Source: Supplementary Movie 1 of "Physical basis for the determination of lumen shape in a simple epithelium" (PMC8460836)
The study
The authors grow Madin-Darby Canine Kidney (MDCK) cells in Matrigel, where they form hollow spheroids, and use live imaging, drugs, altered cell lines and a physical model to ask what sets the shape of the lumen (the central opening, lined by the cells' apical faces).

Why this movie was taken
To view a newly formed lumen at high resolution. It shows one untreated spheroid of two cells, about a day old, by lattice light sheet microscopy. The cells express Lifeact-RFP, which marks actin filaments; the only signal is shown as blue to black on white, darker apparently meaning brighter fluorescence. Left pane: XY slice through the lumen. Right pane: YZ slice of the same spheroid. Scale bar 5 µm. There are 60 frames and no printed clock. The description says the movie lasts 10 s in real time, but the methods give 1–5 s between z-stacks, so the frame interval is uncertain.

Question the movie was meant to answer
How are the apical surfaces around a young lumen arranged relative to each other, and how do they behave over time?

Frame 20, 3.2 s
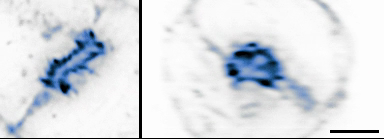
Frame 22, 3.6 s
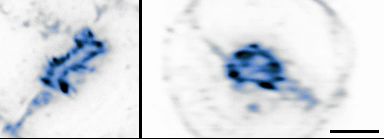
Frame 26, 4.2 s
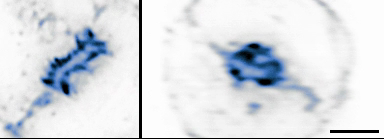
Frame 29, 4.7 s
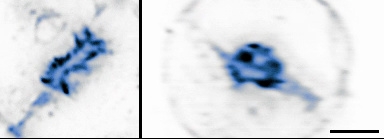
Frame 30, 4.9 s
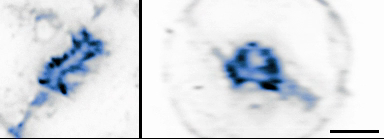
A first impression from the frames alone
An apical ridge sometimes spans the lumen like an internal strut or septum. Frames: the inward projection is found again over much of the movie. At about 4.2-4.4 s it is a continuous actin bridge reaching the facing wall, at 5.3 s a triangle with a fainter bridge from its tip, and at 7.6-10.0 s a long tapered ridge separating two nearly parallel pale channels. By 9.2 s the small pocket is almost completely ringed. Established knowledge: in bile canaliculi, paired apical folds called bulkheads cross the lumen between hepatocytes and are thought to help it bear pressure. Inference: a two-cell MDCK lumen might hold a similar cross-strut, or the ridge could be a remnant septum between two small lumens that have not fully merged. Either would mean lumen shape is set partly by an internal structure and not only by pressure and cortical tension. A simple deep fold is the main alternative, and movement through the slice explains much of the apparent shortening and lengthening.

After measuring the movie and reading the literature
Apparent strut in young lumen: probably folded wall
In the one two-cell cavity filmed, an actin bar that seems to cross the space is most likely a fold of one cell's own wall, because a gap remains between the bar and the opposite wall in the two slices shown, although only a full 3D view could settle it.

Only a 3D volume, junction staining or cutting could prove or exclude a strut, and none is available. This is one spheroid in two slices.

Two MDCK cells share a lumen a few micrometres across. In the YZ view an actin bar seems to divide it into a small pocket and a longer pale band. A brace of that kind, as in bile canaliculi, would mean that lumen shape has an internal support.

The bar is real, but it looks like a complete bridge only in a minority of frames: in 48 of 60 the YZ route round it is clearly lower than a real wall.

The two panes meet along a line, XY column 68 and YZ column 115, which match in every frame. On that line a slit remains between bar and facing wall in 60 of 60 frames (slit at most 0.38, facing wall 0.78 on average). In the five most closed-looking frames the gap is present in 5 of 5 at eight positions along about 2.9 µm, though not reliably at the root. In other frames the test fails at a few positions, where the bar tip or facing wall is dim. The bar's low-Z end also merges with the dark end wall, so contact there is not excluded.

What lies behind the bar is less certain, because the views disagree. In XY the pocket opens to the lower-right cell's cytoplasm in 58 of 60 frames, with a median barrier of 0.00, against 0.18 to the slit and 0.23 for the control wall. In YZ it is nearer the slit in 30 frames and cytoplasm in 18. In XY the route round the tip is no lower than the real wall in 30 of 60 frames, including 25, 27 and 28.

I therefore favour a folded apical wall (about 92%): about 60% slanting cortex with cytoplasm behind it, about 32% a deep fold with lumen on both sides. A strut is about 5%. Movement through the slice (Spearman 0.53) and elongation along Z may make it look closed; that is inference.

Folded walls are already in the source paper. Fig. 1 shows an indented two-cell lumen, and the text reports 200-300 nm separation and inward-bowed faces. Figs. 3 and 4 show irregular lumens without a septum. Movie 2 has no cross-bar. Hepatocyte bulkheads show junction-sealed contact, which is not shown here. What is left as new is only this one description.

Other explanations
(1) About 32%: deep apical fold with true lumen on both sides, joined around its tip. For: the YZ tip route is clearly lower than the real wall in 48/60 frames. Against: XY opens to cytoplasm in 58/60; the XY tip route is no lower than the wall in 30/60 (24 ties, 6 higher).
(2) About 5%: cross-strut like a bulkhead. For: closed look in YZ at frames 25-29, and XY shows no clear way round the tip in those frames. The bar's low-Z end merges with the dark end wall (0.92-0.96 at Z 97-101), so contact at that end cannot be excluded. Against: gap to the facing wall.
(3) About 2%: remnant septum between unfused lumens. For: cytoplasmic bridges and interconnected mini-lumens described in two-cell MDCK. Against: the YZ route is open in 48/60 frames, and the pocket opens to cytoplasm in XY.
(4) About 1%: the bar itself is a deconvolution artefact. Against: persists over many frames and moves with the spheroid. The panes are from one volume, so their agreement is no independent check.

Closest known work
PMC8460836 (source, opened) is the nearest: same lumen, gap and inward-bowed walls. Left as new: only the description of this one bar, which is not a new phenomenon.
PMC8329733 (opened, passages): hepatocyte bulkheads crossing the lumen with tight-junction-sealed contacts by serial EM; warns that one section cannot show whether a lumen is divided. Differs: contact is shown there, not here.
PMC9930133 (opened, passages): bulkheads with junctions and actomyosin; discusses folds of the apical surface. Differs: hepatocytes, junction markers.
PMC7360740 (opened, passages): cytoplasmic bridges at the two-cell MDCK stage, increased by IRSp53 loss, by EM. Same cells and stage; differs: membrane continuity resolved by EM.
PMC10481669 (abstract only): bulkheads increase in obstructed liver.

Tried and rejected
YZ-only saddles gave unstable pocket positions, some outside the lumen; replaced by points on the shared line. The claim that XY shows an open way round the tip at frames 25-29 was dropped: that route equals the real-wall level. The label 'artefact' was dropped, because the bar is a real structure. Unflipped and Y-horizontal matches fitted worse (0.82, 0.89 against 0.94 before the row offset). Searches found no strut in non-hepatocyte or MDCK lumens.

